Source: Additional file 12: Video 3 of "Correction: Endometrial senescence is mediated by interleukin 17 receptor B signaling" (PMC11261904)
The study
The authors study IL17RB signaling in endometrial cells and its relation to senescence. Here they use an organoid-forming culture assay, adding the ligand IL17B and SP600125, an inhibitor of the kinase JNK. The available text is short and does not give the species or cell source; they are probably human endometrial epithelial cells.

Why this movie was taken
It compares the IL17RB(-) subpopulation under four conditions over the first seven days of culture. Layout is 2 x 2: top left, control (neither); top right, SP600125 only (5 µM); bottom left, IL17B only (100 ng/ml); bottom right, IL17B + SP600125. Images are greyscale transmitted light, with no fluorescent marker. Printed clocks run from 0h00m to 168h00m over 85 frames, so about 2 h apart if evenly spaced. Scale bar 100 µm in each panel.

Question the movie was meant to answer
How do IL17RB(-) cells behave in organoid culture over seven days, and does adding IL17B, the JNK inhibitor, or both make any difference?

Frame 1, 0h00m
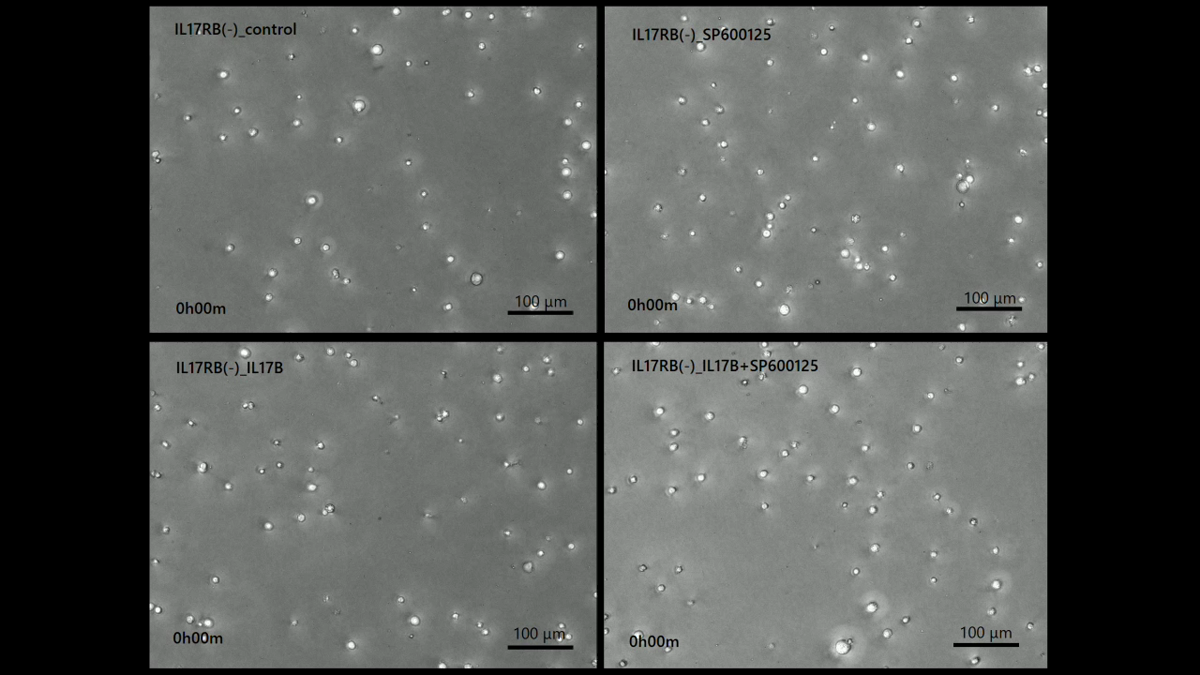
The endometrial cells, probably human epithelium, have just been dispersed and start as isolated, rounded single cells. Most are about 10 µm across and strongly refractile, as expected of cells with intact membranes that have not spread. Halos and differing sharpness suggest they are suspended at several depths, probably in a basement-membrane-like gel. In other endometrial cultures, a minority of such cells survive the loss of neighbours, divide, polarise and enclose a lumen, forming a hollow epithelial organoid; the rest stay single or die.

These cells were selected as lacking IL17RB, the receptor subunit for IL17B. In other cells this receptor signals through adaptors to NF-κB and MAP kinases, including JNK. IL17B should therefore do little here unless some cells carry or regain receptor. JNK also responds to stress, including dissociation, so SP600125 could alter survival or growth without the ligand.

No organoid or lumen is evident in any condition. A few cells are larger, around 20 µm, and some small, dark or granular bodies are probably dying cells or fragments. All four populations look broadly alike, though the SP600125 culture contains several small clusters, whose later growth could reflect aggregation as well as division.

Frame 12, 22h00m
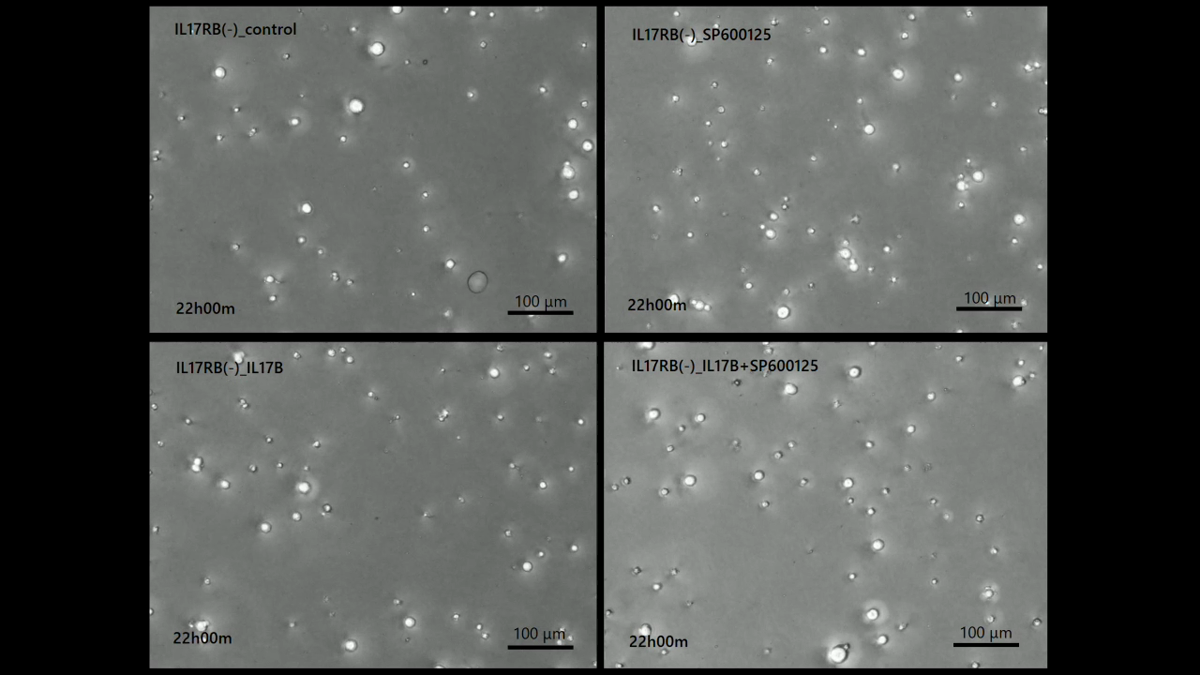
The IL17RB(-) cells are separating into a minority that grows and a majority that stays small or shrinks, in all four conditions. Scattered cells that began near 10-15 µm now reach roughly 20 µm and remain strongly refractile, while many neighbours are smaller and dimmer. The enlargement is gradual and mostly in place, so it probably reflects cells recovering from dissociation, rebuilding mass and perhaps entering the cell cycle. Some could already be tight two-cell bodies, but no internal boundaries are resolved. The shrinking cells are probably dying or arrested after losing neighbour contact.

A few cells instead swell and turn pale. One in the control clears within about 2h and widens from 18 to about 28 µm, thin-edged, more like a ghost after membrane failure than a lumen-bearing organoid. With SP600125, a large cell in a small cluster swells to about 21 µm by 10h, then pales and shrinks; by 22h a compact refractile body of about 13 µm sits in its place, so a living cell either recovers or is left behind. With IL17B, a pale sphere lasts from about 8h to 18h.

With SP600125, some clustered cells enlarge and press together, so contact may add to division. Growing cells appear with or without IL17B or the inhibitor, so neither is clearly needed or blocking at this stage.

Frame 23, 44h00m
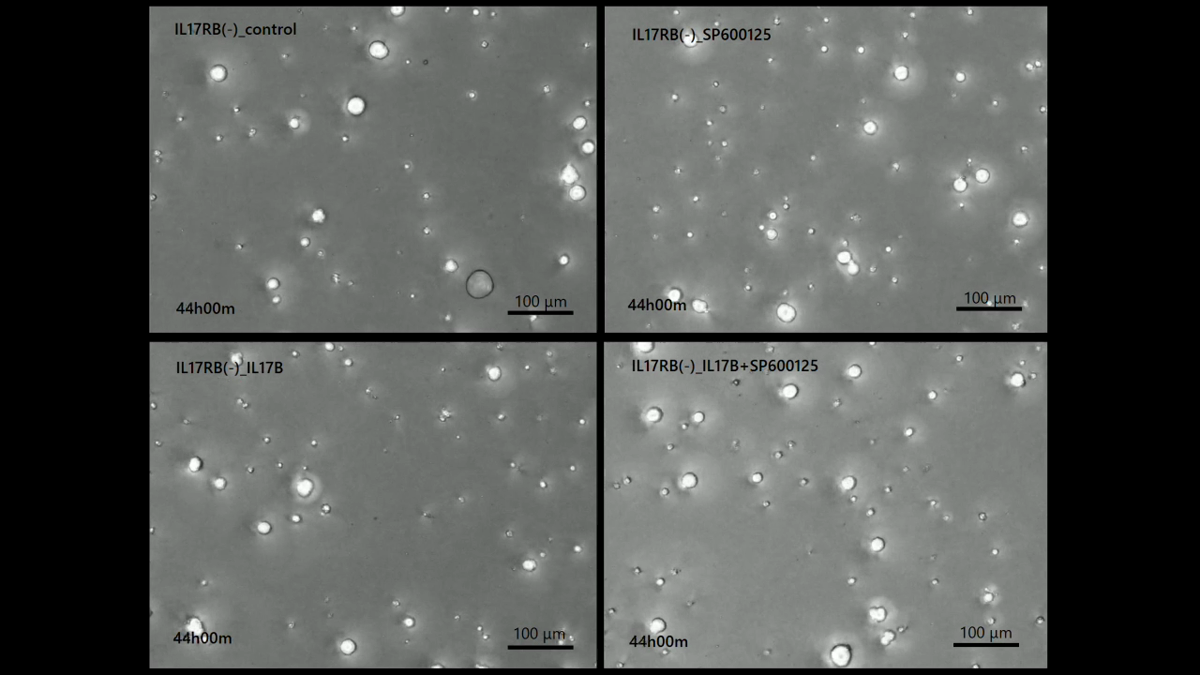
The surviving minority of IL17RB(-) cells is now building small multicellular bodies, probably by division. In every condition, several bodies of about 20 µm reach 25-30 µm, roughly doubling in volume, while most small cells stay the same or fade. With SP600125, one clustered body becomes lobed and elongated, then rounds up again. With IL17B plus inhibitor, one body is briefly lobed at about 40 h before smoothing. Both fit division followed by daughters compacting through cell-cell adhesion, although contacting neighbours could do the same. No lumen is resolved inside these bright bodies.

One control body shifts about 20 µm, changing shape as it goes, so some cells probably still crawl or pull on their surroundings.

The pale control sphere widens to about 40 µm and becomes rounder and sharply bounded. That weakens my ghost reading: a sealed, fluid-filled cyst or blister fits better.

Growth still occurs in all conditions; differing starting cells preclude ranking them.

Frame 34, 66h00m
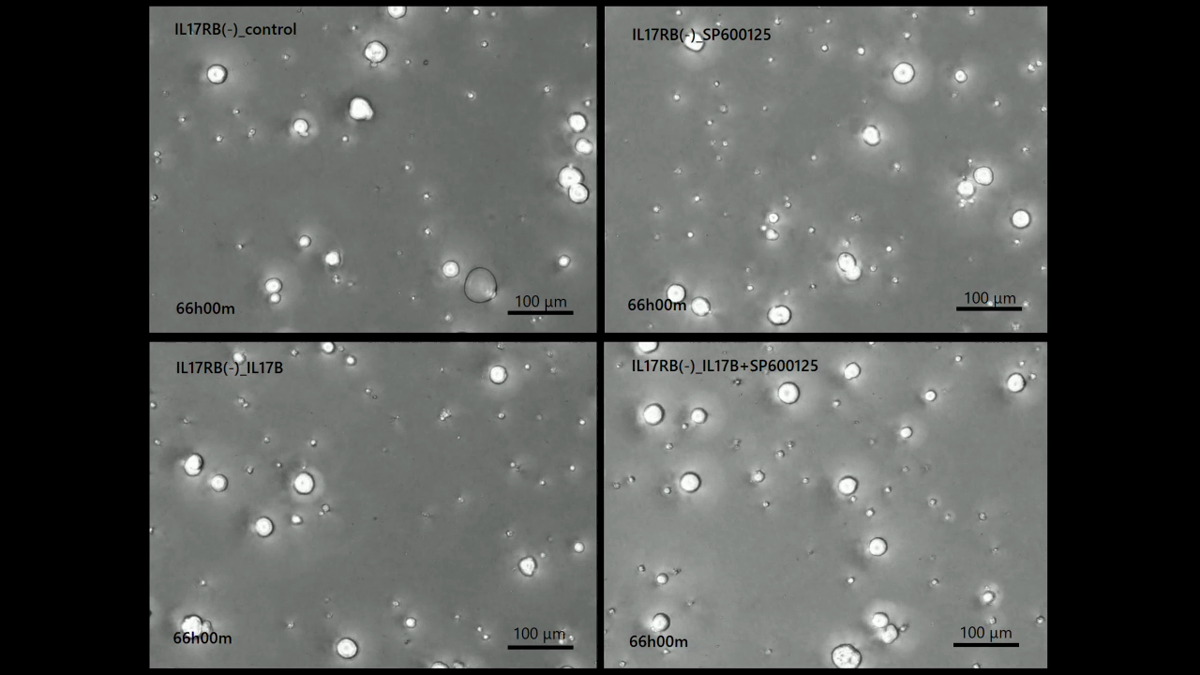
The surviving IL17RB(-) cells keep turning into small multicellular bodies, and their growth now shows more as lobes and seams than as swelling. Most growing bodies measure about 25-35 µm. Lobed or angular outlines appear in all four conditions, probably from division with incomplete compaction. With SP600125, one body becomes two-lobed, while the touching pair flattens together but keeps a visible seam, so contact has not clearly fused them. With both additions, the largest is now bumpy and about 45 µm across. No lumen is resolved in these bright bodies.

One control body travels about 70 µm past a stationary neighbour, strengthening the case for active crawling. With SP600125, another body turns irregular, shifts toward its neighbour and rounds up beside small granules, possibly shed fragments.

The pale control cyst expands to roughly 50 µm, still sharply bounded, probably through fluid uptake; its wall remains too thin to call epithelial.

No condition clearly blocks growth, and most small cells remain arrested or dying.

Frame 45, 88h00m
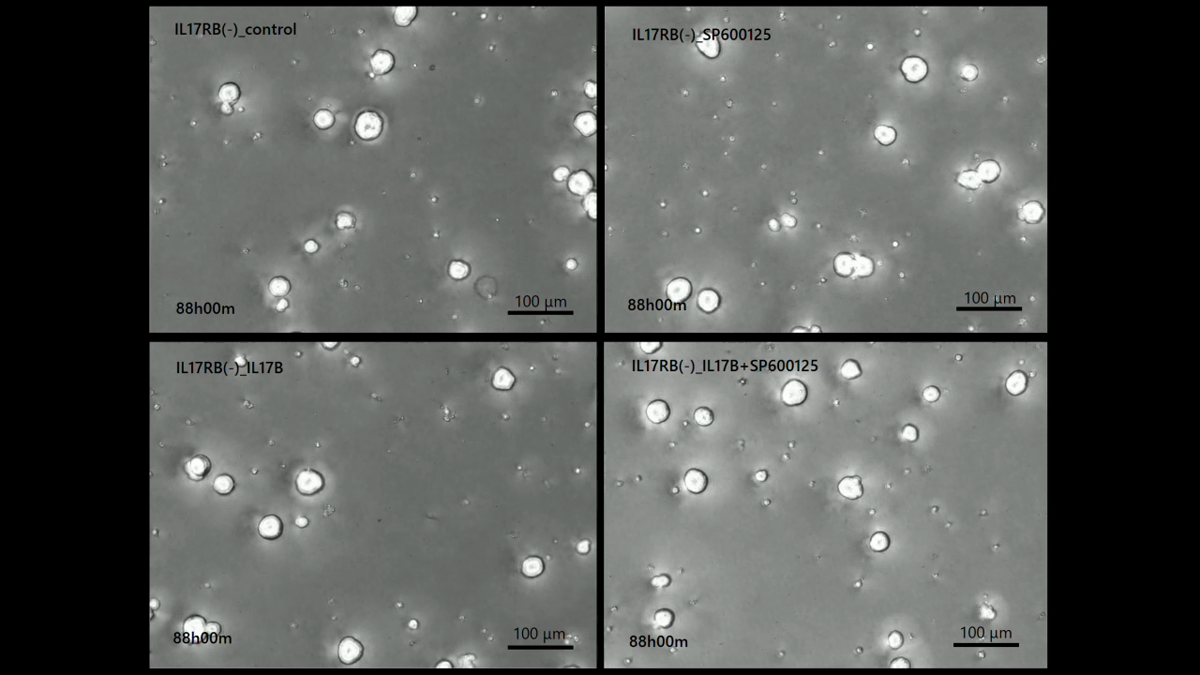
The surviving IL17RB(-) bodies keep remodelling and growing modestly, to about 30-45 µm, in all four conditions. A lobed control body that has stayed in place rounds into a smooth sphere of roughly 43 µm by 80h, as expected if its cells adhere and compact. The control body that crawled earlier does the opposite: it turns knobbly by 74h, reverses course and travels about 75 µm between 78h and 88h, away from two small granular cells present since the start. A small neighbour of the control cluster probably crawls across it, reaching the other side by 84h and rounding up, though its path partly runs along the field's edge.

With SP600125, the seamed pair separates into two abutting bodies, so contact had not fused them. Nearby, two previously separate bodies come to touch.

The control cyst collapses from about 52 µm at 70h to 38 µm at 74h, then stays faint near 35 µm. All four fields jump by about 15-25 µm at 72h and partly return by 74h, so the plate was probably handled, perhaps to change medium, as is routine every two to three days in endometrial organoid culture (PMC13042198). Mechanical or osmotic shock may therefore have burst it.

With both additions, one small body becomes ragged, possibly dying, and the largest leaves view. Neither IL17B nor the inhibitor clearly alters growth.

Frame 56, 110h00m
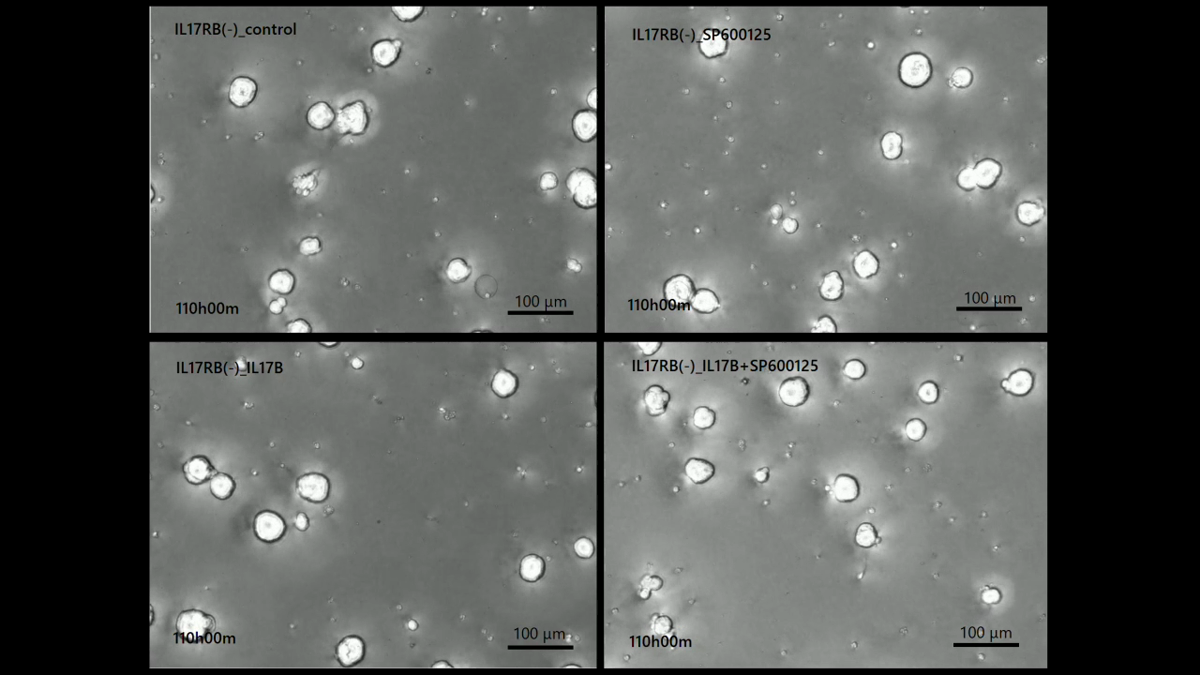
Growth, rearrangement and probable death now run side by side among the surviving IL17RB(-) bodies. A smooth SP600125-treated sphere and an IL17B-treated sphere each enlarge from about 40 to nearly 50 µm, probably by continued division with tight cell-cell adhesion. The large control sphere instead becomes bumpy by 92h, then angular as it reaches its neighbour by 110h, so compaction was reversible.

The knobbly control body keeps travelling, but from about 102h it breaks into bleb-like lobes, then a ragged granular mass, probably apoptosis or loss of adhesion. With both additions, a lobed body smooths over, while two others become fragmented or granular. My dying reading of the ragged body there was probably wrong: it rounds up from about 100h and stays compact.

With SP600125, the abutting pair separates to about 60 µm centre to centre while another pair meets, so contact need not produce fusion. The collapsed control cyst stays unchanged. No lumen is resolved, and no treatment effect stands out.

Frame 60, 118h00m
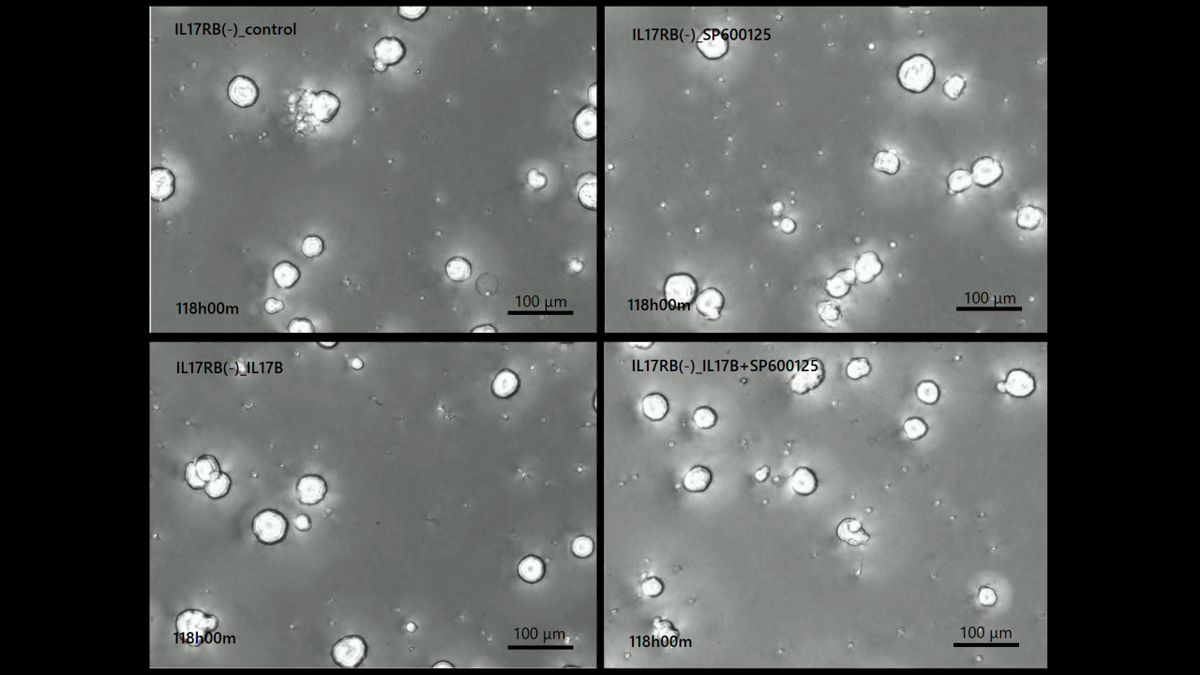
The surviving IL17RB(-) bodies are switching between loose, lobed forms and compact spheres, probably as division and cell movement compete with cell-cell adhesion. With both additions, a lobed body passes through a two-lobed stage at 112h and is a smooth sphere by 118h. Of the two fragmented-looking bodies near the lower edge, one consolidates by 114h and the other stays ragged, so fragmentation was not reliable evidence of death. The large sphere does the reverse, elongating by 114h and becoming bumpy, while another body travels about 65 µm, roughly 8 µm/h.

In the control, the ragged travelling mass stretches out and reaches the adjacent pair by 112h. The smooth member of the pair stays compact, while the angular member loses its outline as the ragged mass meets it. By 118h one sphere remains beside a single spreading granular cloud, so the two loosened bodies have probably mixed. Weakened adhesion would explain this, though some cells may also be dying.

With SP600125, one touching pair draws partly apart and another meets through a small lobe that one body extends. An IL17B-treated cluster gains a distinct lobe. Growth and remodelling persist in all conditions, with no clear treatment effect or resolved lumen.

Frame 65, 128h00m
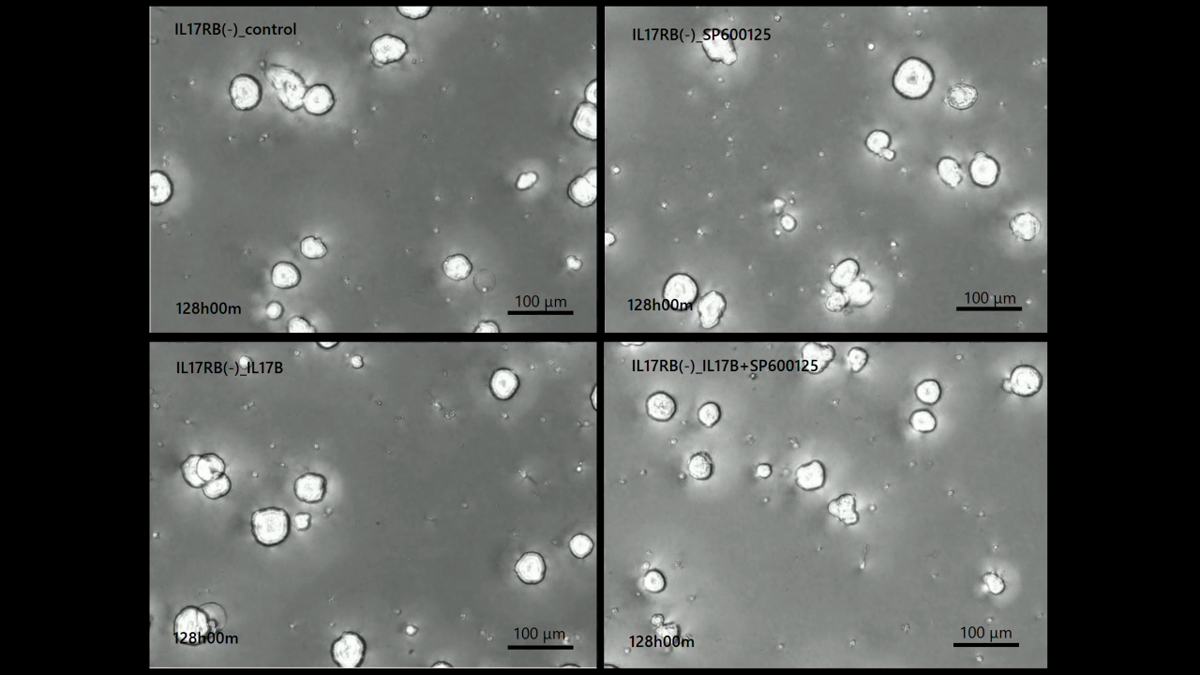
Cell-cell adhesion is regaining ground in some IL17RB(-) bodies while others loosen, so remodelling continues in all conditions. In the control, the granular cloud beside the compact sphere gathers between 122h and 128h into a bright, elongated body roughly 80-90 µm long, wedged between two spheres. Many of its cells were therefore probably alive and only loosely attached, rather than dying.

With SP600125, the clustered bodies slide around one another from a chain into a tight group. The two smaller lobes draw into one oval, while the largest body stays distinct. Both lobes probably belong to the body that extended a lobe at 118h, so this is better read as one body recompacting than as two fusing. Elsewhere there, a small body turns pale and granular.

With IL17B, a cluster's side lobe clears and inflates between 120h and 124h into a thin-edged sphere of about 40 µm by 128h. That speed suggests fluid entry rather than growth, as in the control's cyst. With both additions, a travelling body becomes three-lobed and a smooth one turns granular. No treatment effect stands out.

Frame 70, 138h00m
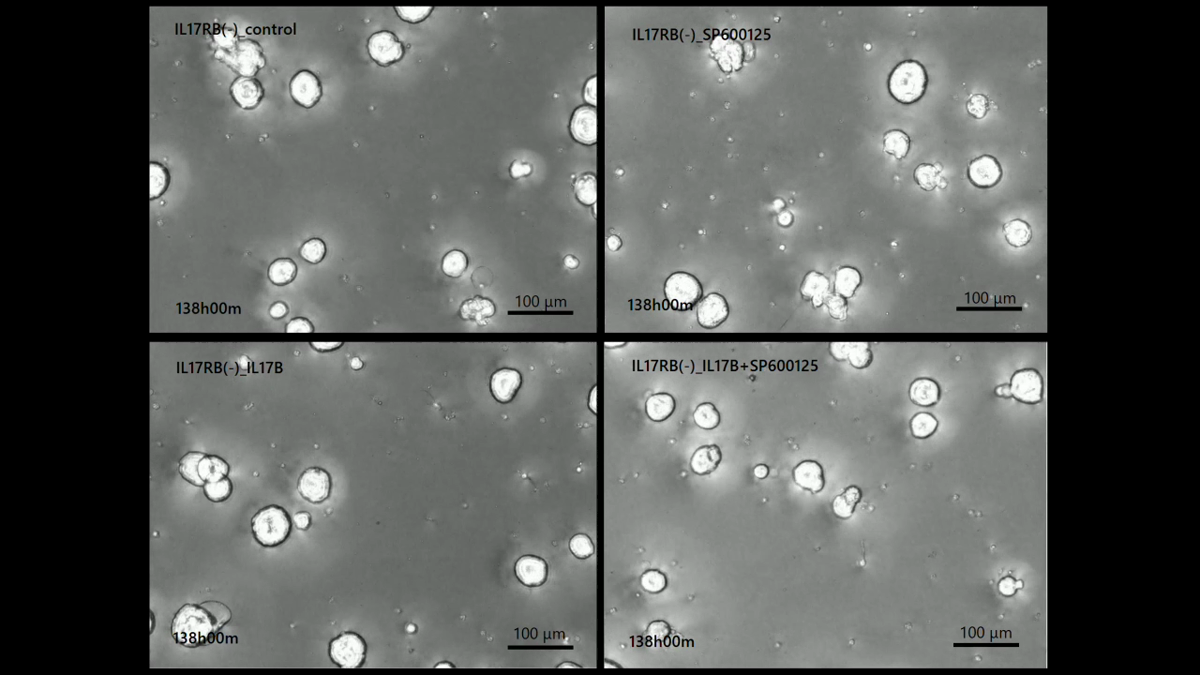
The IL17RB(-) bodies keep cycling between loose and compact states, and contact between compact bodies rarely makes them merge for good. In the control, the elongated mass leaves one sphere by 132h, slides over the other and spreads into a ragged sheet beyond it, while both spheres stay compact. This fits collective crawling by weakly attached, living cells.

With SP600125, the oval stays whole, which supports recompaction of a single body. The largest body and the smaller third one loosen into a shared ragged mass at 132-136h, yet three bodies are again resolved by 138h, so even intimate contact can be reversible. Nearby, two budded bodies draw their lobes in and round up. The pale granular body loosens, then contracts from about 45 to 33 µm, through compaction or cell loss.

With both additions, the granular sphere loosens, then tightens into an oval, so granularity alone does not mean death.

With IL17B alone, bodies mostly stay put, one rounding and enlarging to about 50 µm. The blister stretches out of round but stays sealed and clear, with no obvious loss of volume. That relative quiet is suggestive, but a single field cannot establish a treatment effect.

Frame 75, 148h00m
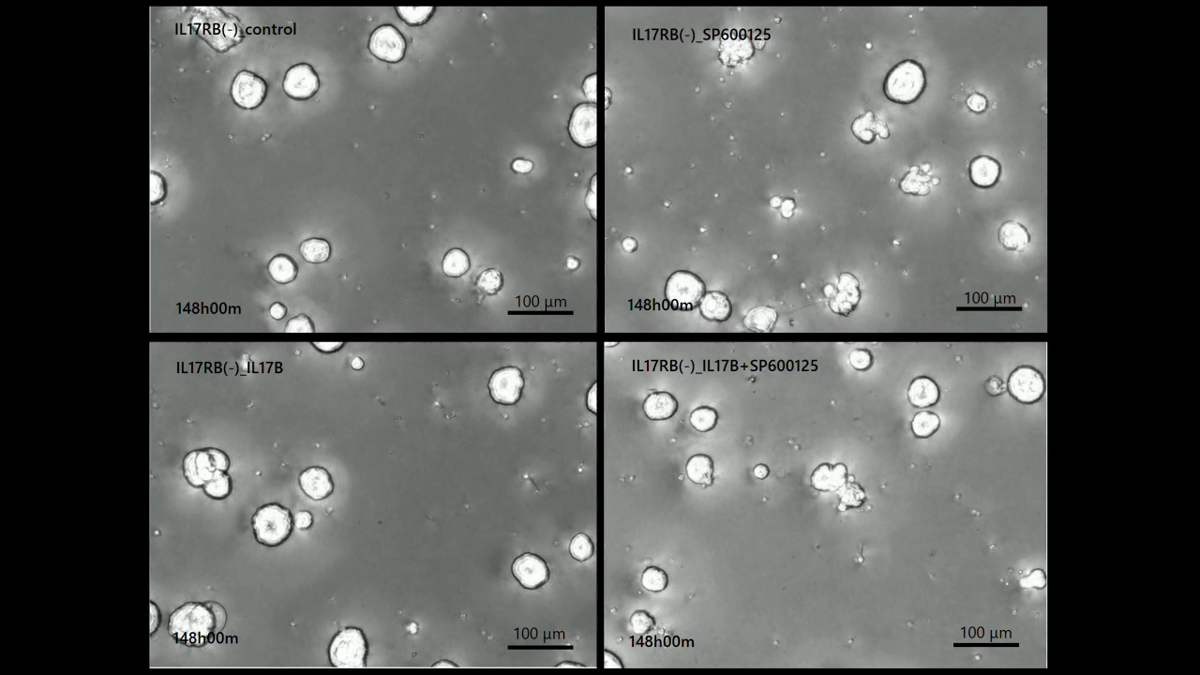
Bodies of IL17RB(-) cells are again loosening and crawling, mostly where SP600125 is present. With the inhibitor alone, one of the three resolved bodies breaks away and travels about 95 µm by 148h, roughly 10 µm/h, while the other two press into one lobed mass. A fine line in the gel near its path could be matrix pulled taut by traction. Nearby, one body becomes lobed as it shifts and another spreads into loose, granular lobes. A small rounded body turns two-lobed at 144h and sits against a third by 148h, which probably reflects division.

With both additions, a smooth body turns lobed and meets its ragged neighbour. A large body there rounds up and pinches off its former side lobe, which turns granular by 144h, then pale, but stays nearly touching it, so whether the lobe has been shed is open.

In the control, the crawling sheet moves toward the field's edge, and a loose body tightens while moving over the collapsed cyst's site.

With IL17B alone, bodies again stay largely in place. Contrasting fields hint that JNK inhibition favours loosening, but the control's mobile cells argue against a requirement for it.

